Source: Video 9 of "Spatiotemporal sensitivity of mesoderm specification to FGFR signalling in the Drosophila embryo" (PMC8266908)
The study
The authors built Opto-htl, a light-activated form of the FGF receptor Heartless (its cytoplasmic part fused to CRY2-mCherry and anchored to the membrane; 488 nm light clusters it). They switch it on in the mesoderm at chosen times, places and intensities and examine the developing heart and muscles.

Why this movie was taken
It follows heart cells in a twi::Gal4>hand::GFP;Opto-htl embryo illuminated with a 488 nm laser from late stage 10 until early stage 13, then filmed by light-sheet microscopy until stage 16. Green is hand::GFP, expressed from stage 13 in all heart cells and the adjacent visceral mesoderm. Red is not explained in the legend; it is probably the mCherry tag of Opto-htl in the mesoderm. Single panel, lateral view, embryo long axis vertical. A scale bar (lower left) and clock (lower right) are printed but too small to read reliably; the frame interval is not stated.

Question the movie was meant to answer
After this light treatment, where are the GFP-positive cells, and how do they move and become arranged over time?

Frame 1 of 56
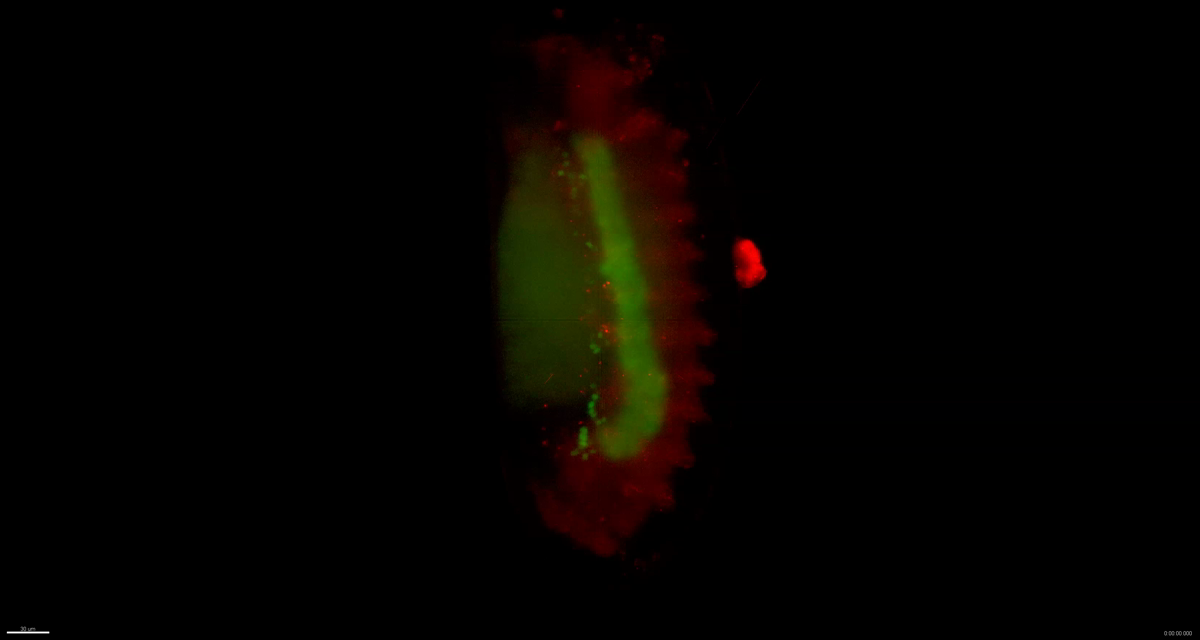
This is a Drosophila embryo just after germ-band retraction, when the mesoderm has divided into body-wall muscle, visceral muscle and heart. Normally a single row of cardioblasts, with pericardial cells beside it, forms along each dorsal mesodermal edge. As the epidermis closes over the yolk, the two rows move to the dorsal midline and join into a tube. Heartless, the FGF receptor, guides early mesoderm spreading and then helps specify heart and muscle progenitors through Ras/MAPK. Here, light clustered Opto-htl without ligand throughout the mesoderm during heart-cell specification and early assembly, so the movie tests whether unpatterned signalling leaves cells able to align and migrate.

At the start the dorsal side is still open. A large, diffusely glowing mass, probably yolk with autofluorescence, lies dorsal to a continuous hand::GFP band that is most likely visceral mesoderm along the gut. Between them, small GFP-positive cells, presumably cardioblasts and pericardial cells, form a broken line, with short chains and clusters toward the probable posterior end and only scattered cells further forward. The gaps could reflect missing or misplaced cells, or simply a reporter just switching on. The probable mCherry signal marks segmental mesoderm bulging along the ventral side, so trunk segmentation is intact.

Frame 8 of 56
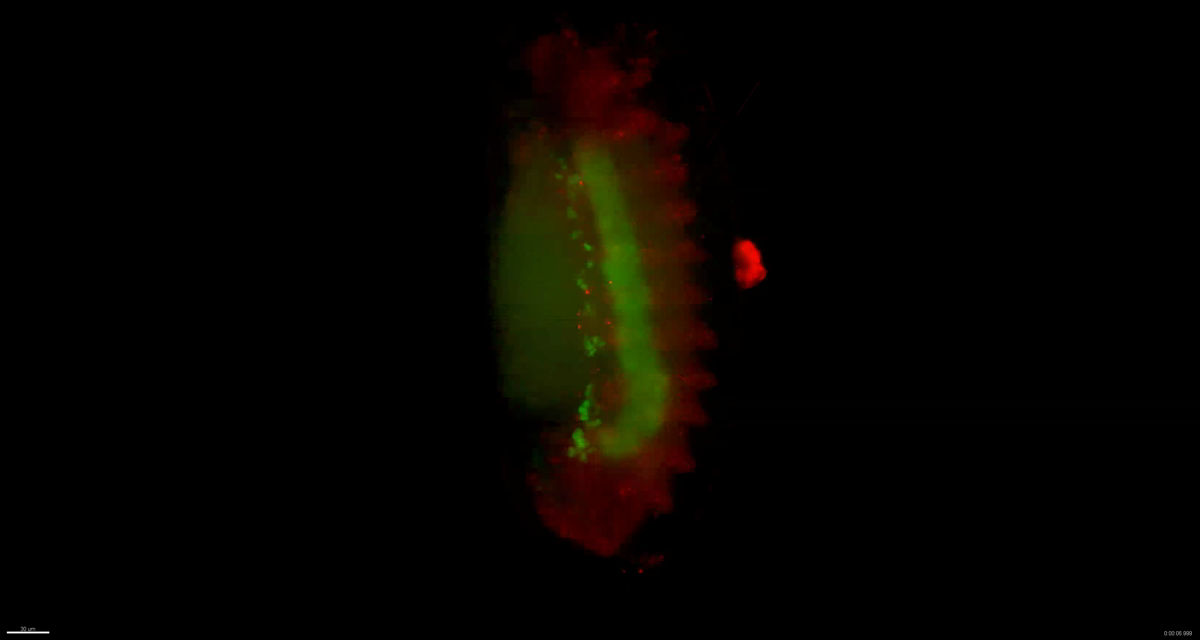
More heart cells are now reporting Hand activity, so much of the early patchiness reflected a reporter still switching on rather than missing cells. In other work, Tinman and the GATA factor Pannier drive hand in cardioblasts and pericardial cells, and GFP needs time to fold and accumulate. Cells in the sparse middle and anterior stretches brighten into a dotted line between yolk and visceral mesoderm, becoming clear mainly in the second half of the interval, while the posterior clusters grow brighter and fuller. The new signal appears largely in place, with no obvious migration along the embryo, which fits delayed expression better than recruitment from elsewhere.

The line is still not an even row: posterior cells sit in irregular clumps with gaps between them, and anterior cells remain more isolated. Excess Heartless signalling may have disturbed cell number or alignment, but late expression could still explain some gaps. The dorsal side remains open, and the row has not advanced noticeably over the yolk.

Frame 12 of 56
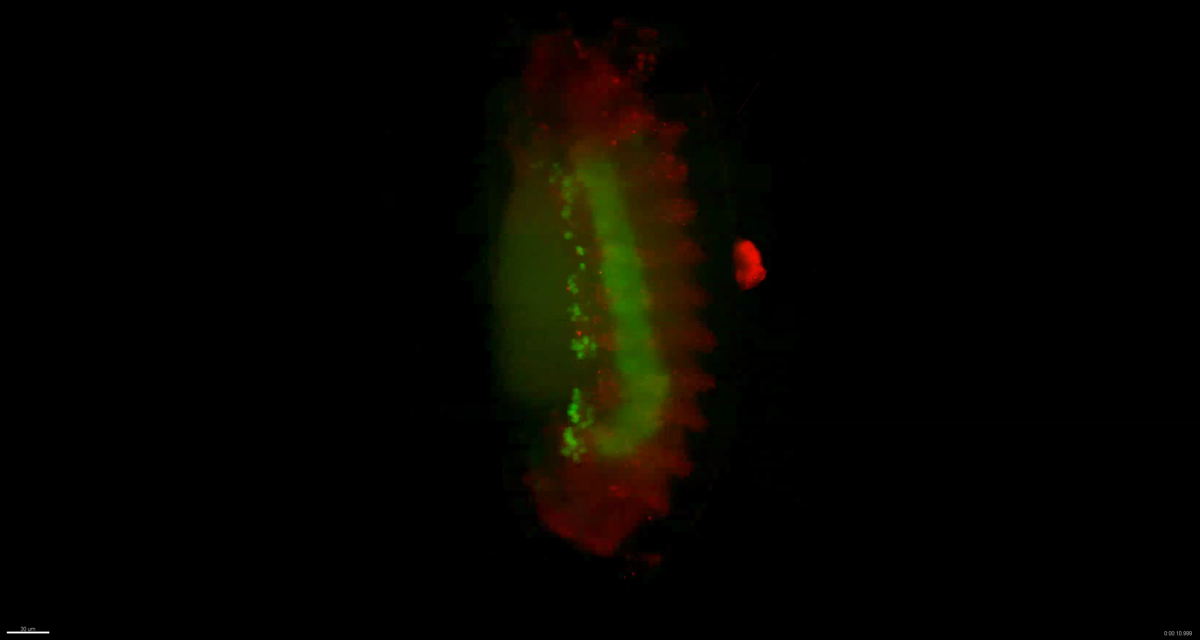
The heart cells have begun to move dorsally over the yolk as a loose, shared front. The row shifts by roughly one cell diameter while the visceral band stays nearly still, so the space between them widens and whole-embryo drift is unlikely. The shift is gradual, and cells largely keep their order along the body. In normal embryos, cardioblasts travel just beneath the leading edge of the closing epidermis while also migrating actively. Either could drive this movement, since the epidermis is unlabelled here.

Hand activity keeps rising in the middle and anterior cells, and small groups become clearer there. The cells still do not even out into a row: a compact clump in the posterior half remains separated from the next posterior group by a clear gap. Its persistence as neighbours brighten makes delayed reporter expression a weaker explanation, and favours missing or misallocated heart cells, probably from unpatterned Heartless signalling. Dorsal movement therefore starts despite defective alignment.

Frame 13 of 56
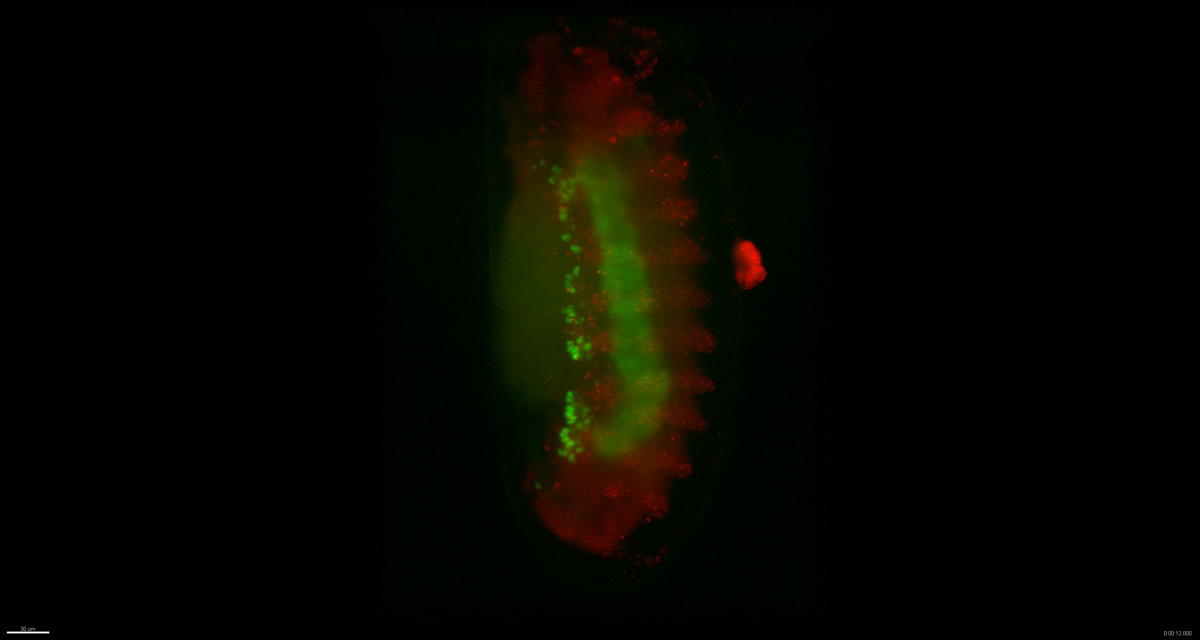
The heart cells continue their slow dorsal advance, moving less than one cell diameter toward the yolk while the visceral band and ventral segments stay nearly in place. The groups move without exchanging neighbours or closing the posterior gap, so advancing dorsally is not by itself evening out the row.

Within the posterior group, closely stacked, brighter cells lie along the dorsal edge, with dimmer, looser cells on the visceral side. This suggests cardioblasts leading and pericardial cells trailing, although hand::GFP marks both and cannot identify them. The more anterior clump remains several cells wide instead of forming a file, consistent with locally disturbed cell allocation or alignment. One faint GFP-positive cell lies apart near the posterior end, possibly a misplaced heart cell.

The probable mCherry signal looks more punctate across the mesoderm, as clustered or internalised Opto-htl might, but the whole image sharpened at once, so this is not evidence of new receptor clustering.

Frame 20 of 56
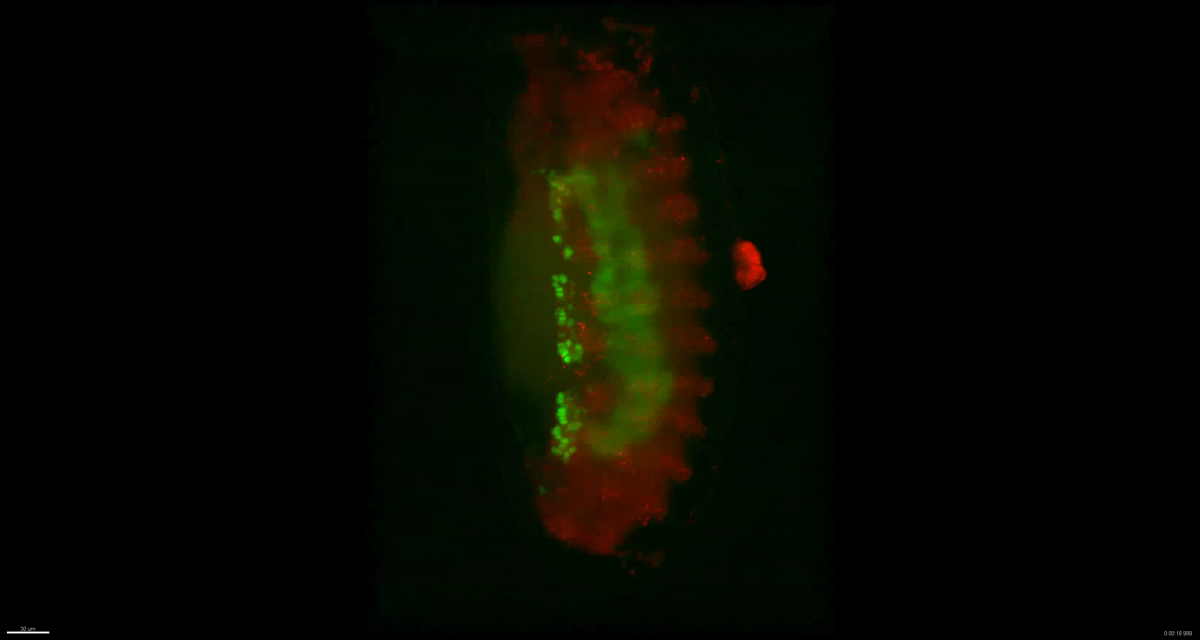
The heart cells keep advancing dorsally over the yolk, by about another cell diameter, and their groups fill out. The posterior group's dorsal edge becomes straighter, as expected if cardioblasts are lining up with their neighbours while pericardial cells trail. The groups do not shorten along the body, however, so their denser look comes at least partly from rising Hand reporter rather than from closer packing. The gap between the two posterior clumps persists, and more anteriorly only a few cells bridge the row. Cells therefore seem able to advance together, but too few, or poorly placed, to make a continuous file. The gap is roughly 20 to 25 µm long, somewhat less than one body segment, so the missing cells could be most of one segment's share on this side. The lone posterior cell has not joined them.

Late in the interval, the visceral band broadens and its smooth outline becomes lobed, while its anterior end extends dorsally toward the heart cells. The visceral mesoderm is probably spreading around the midgut as the gut encloses the yolk. Bright mCherry puncta shift between heart and gut, perhaps carried by macrophages that have engulfed debris, though no marker identifies them.

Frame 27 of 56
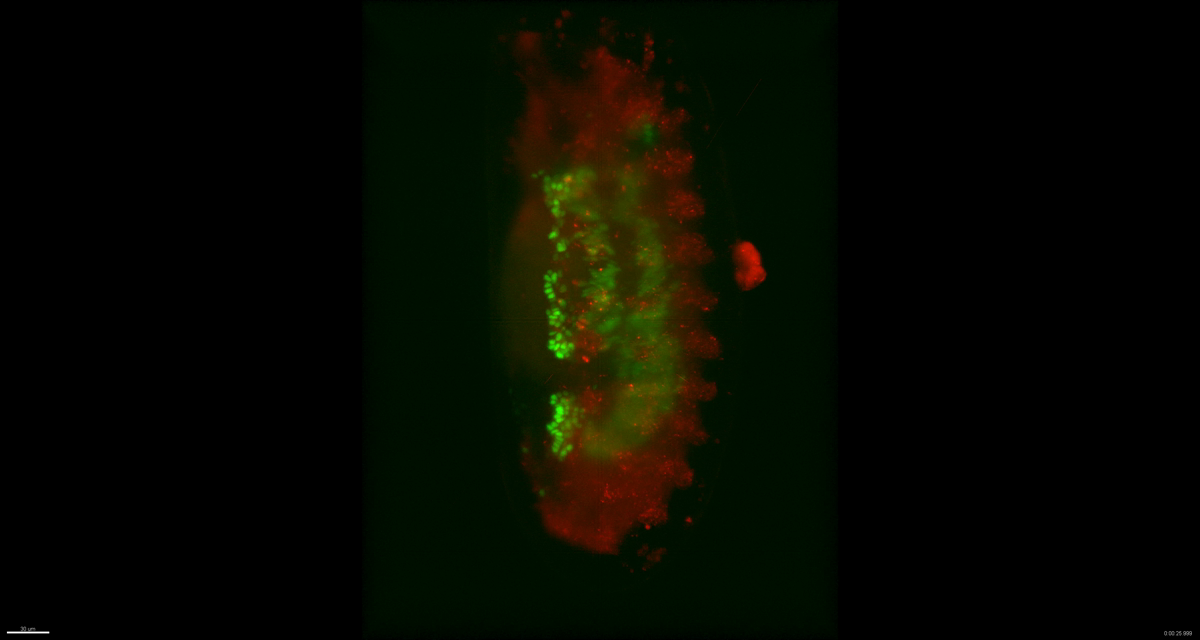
The visceral mesoderm is now stretching around the midgut. Its single band splits lengthwise, first as a faint cleft and then as two strips, one displaced toward the heart and one staying ventral, with dim tissue between them. The split is clearest in the anterior and middle regions, while the posterior loop stays whole. In normal embryos, each visceral founder cell fuses with one fusion-competent cell, and the binucleate circular muscle stretches dorsoventrally until it encloses the gut (PMC4169254). The same process is probably at work here, with GFP-positive nuclei moving apart as the fibres lengthen. The opposite flank of this embryo and a hand::GFP control also show two strips, so torn fibres are an unlikely explanation.

The heart cells advance unevenly: the middle groups move about one more cell diameter dorsally, roughly 6 µm, while the posterior group moves only about half as far. The middle clumps now nearly join into one file, as expected if neighbours are adhering, but it is uneven in width and only a few cells bridge it to the anterior group. The posterior gap has not narrowed, and the lone cell remains apart, strengthening the case for a lasting allocation or placement defect.

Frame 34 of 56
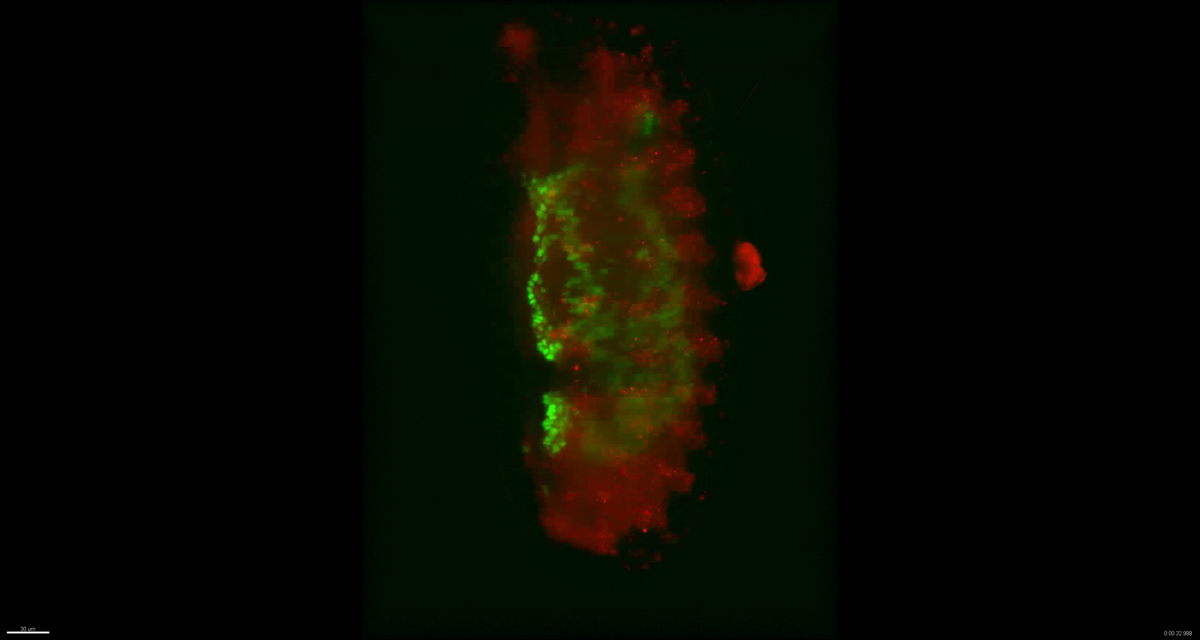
The middle and anterior heart cells are now turning from clumps into a thin file as they advance about another two cell diameters dorsally, some 13 µm. Closely stacked, elongated cells line the front of the middle group, with a few dimmer cells behind. This fits cardioblasts aligning through adhesion while pericardial cells trail. The exposed yolk shrinks to a narrow strip in this view as the row advances, so dorsal closure is well under way.

The advance becomes more uneven. The posterior group moves only about one cell diameter, and the middle group's posterior end, next to the gap, also lags in a clump, so the row bows. That uneven motion argues against simple embryo rolling. The gap itself remains open. Heart cells can therefore still migrate and align after the light treatment, but less well beside the break, perhaps because neighbour contacts are missing there. The posterior group also stays several cells wide, which by itself need not be a defect, because the posterior heart normally carries more pericardial cells than the aorta.

The visceral strips separate further, widening the space between them, as expected if the midgut muscle is still stretching around the yolk.

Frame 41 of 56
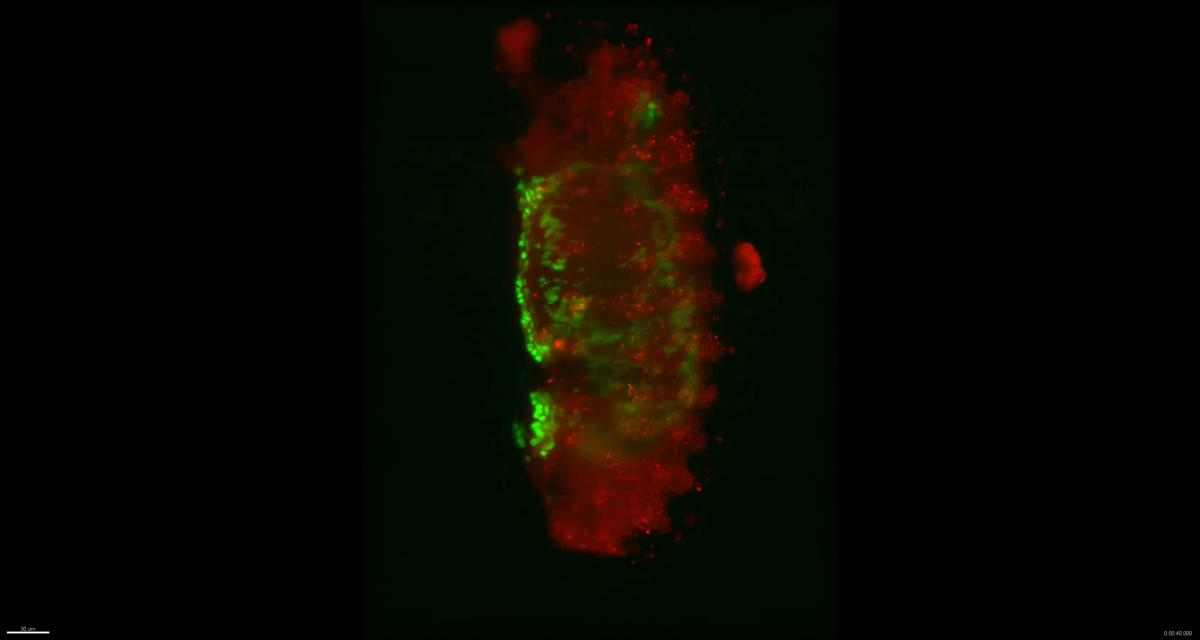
The heart rows are converging on the dorsal midline. The near row advances about one and a half to two more cell diameters, and the exposed yolk almost disappears from this side. The posterior group, which lagged before, now moves about as far as most of the row. Late in the interval, a dimmer, elongated GFP-positive patch emerges on its dorsal side. This is most likely the posterior end of the opposite row coming into view: in the dorsal view of the same embryo, the opposite row is unbroken and its tail approaches this group across the midline. Slight rolling may help expose it.

The middle and anterior cells now form a nearly continuous, narrow front, so the sparse bridge between them has largely filled in through local alignment. The anterior end and posterior group remain several cells wide, and the gap ahead of the latter stays open. Approaching the midline therefore does not repair the break.

The dorsal visceral strip shifts toward the heart while the ventral one stays far ventral, leaving a wider, clearer space, as expected if muscle is still stretching around the midgut. Their opposed positions argue against rolling alone.

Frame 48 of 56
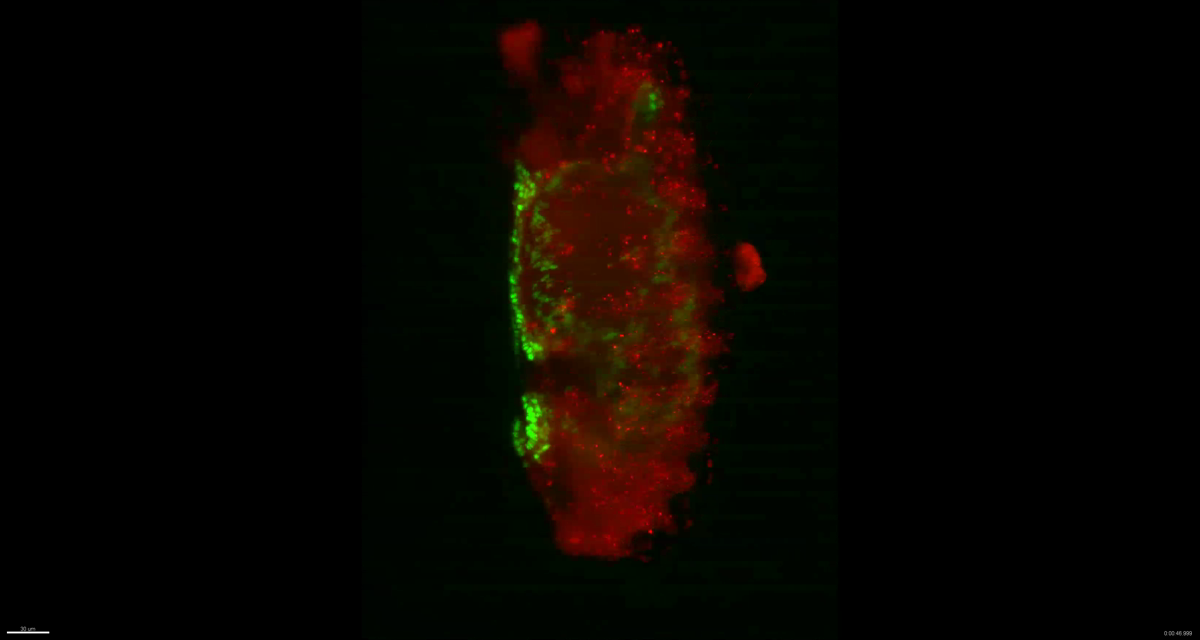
The two heart rows are drawing together at the dorsal midline. The near row advances by nearly another cell diameter, and late in the interval a faint second line of GFP-positive cells appears just beyond its middle stretch. The posterior group closes on the dimmer patch dorsal to it until the two nearly touch. The dorsal view of this embryo, where an unbroken opposite row meets this one along the middle, supports reading both as the opposite row rather than as misplaced cells. Lumen formation cannot be judged from this side view.

The middle row stays a narrow file, yet the posterior gap keeps its width, about 25 µm. Cells can therefore approach the opposite side without sealing a break along their own side. The broad anterior clump need not be a defect: hand is also expressed in lymph gland cells, which normally flank the anterior heart.

The dorsal visceral strip draws closer beneath the heart and breaks into finer, more scattered spots, while a thin arc still rounds the anterior midgut. The gut muscle is probably still stretching to enclose the yolk. Its overall glow continues to weaken, as it has since the band began to spread, while the heart cells stay bright.

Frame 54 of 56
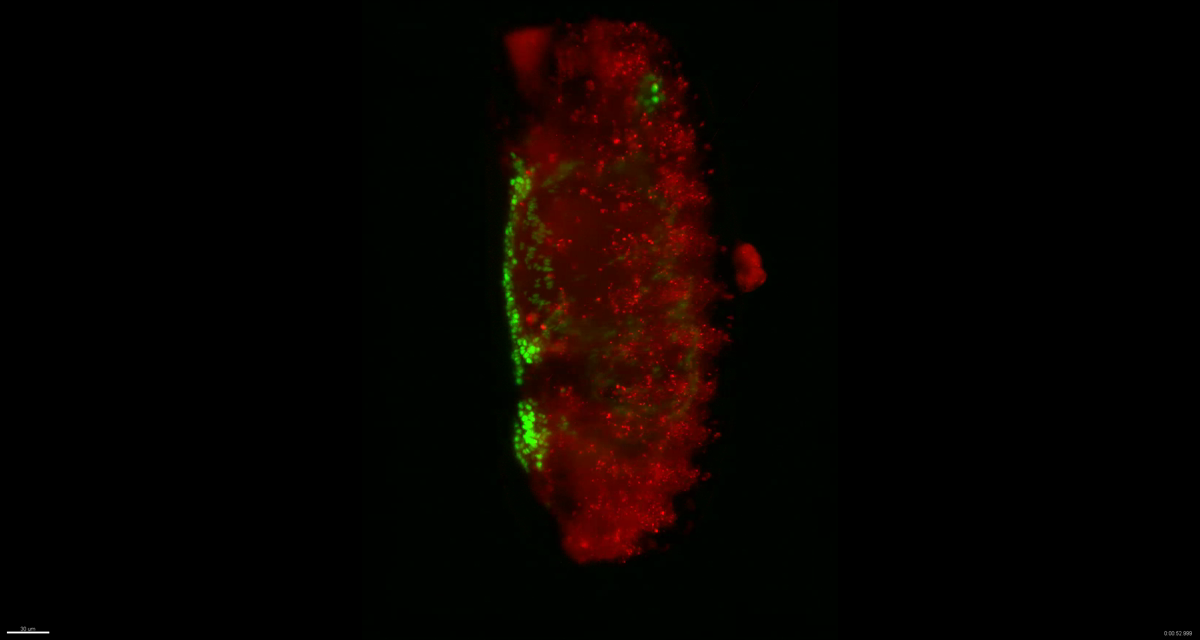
The two heart rows now lie side by side at the dorsal midline along the middle stretch. The posterior group and the patch dorsal to it, separate before, have closed into one compact block. Along the middle stretch, the faint second line merges with the near file. Such pairing would fit cardioblasts adhering to their partners across the midline, although this side view cannot resolve contacts or a lumen.

A thin line of dimmer GFP-positive cells emerges early and lengthens into the posterior gap along its dorsal edge, roughly halving the visible gap. It lies beyond the near row's terminal clump, which itself hardly moves toward the posterior group. The dorsal view shows the opposite row running unbroken past this same gap, so these are almost certainly opposite-row cells exposed by convergence, not near-row cells spreading in. The break therefore persists and belongs to this side only.

The visceral muscle strips fade further, mostly by losing their diffuse glow, while heart cells stay bright. Hand expression failing in the gut is unlikely to be the whole cause: hand-GFP normally persists in visceral muscle to the end of embryogenesis (PMC1891290). Bleaching, muscle spreading or growing body wall over the gut could all contribute.

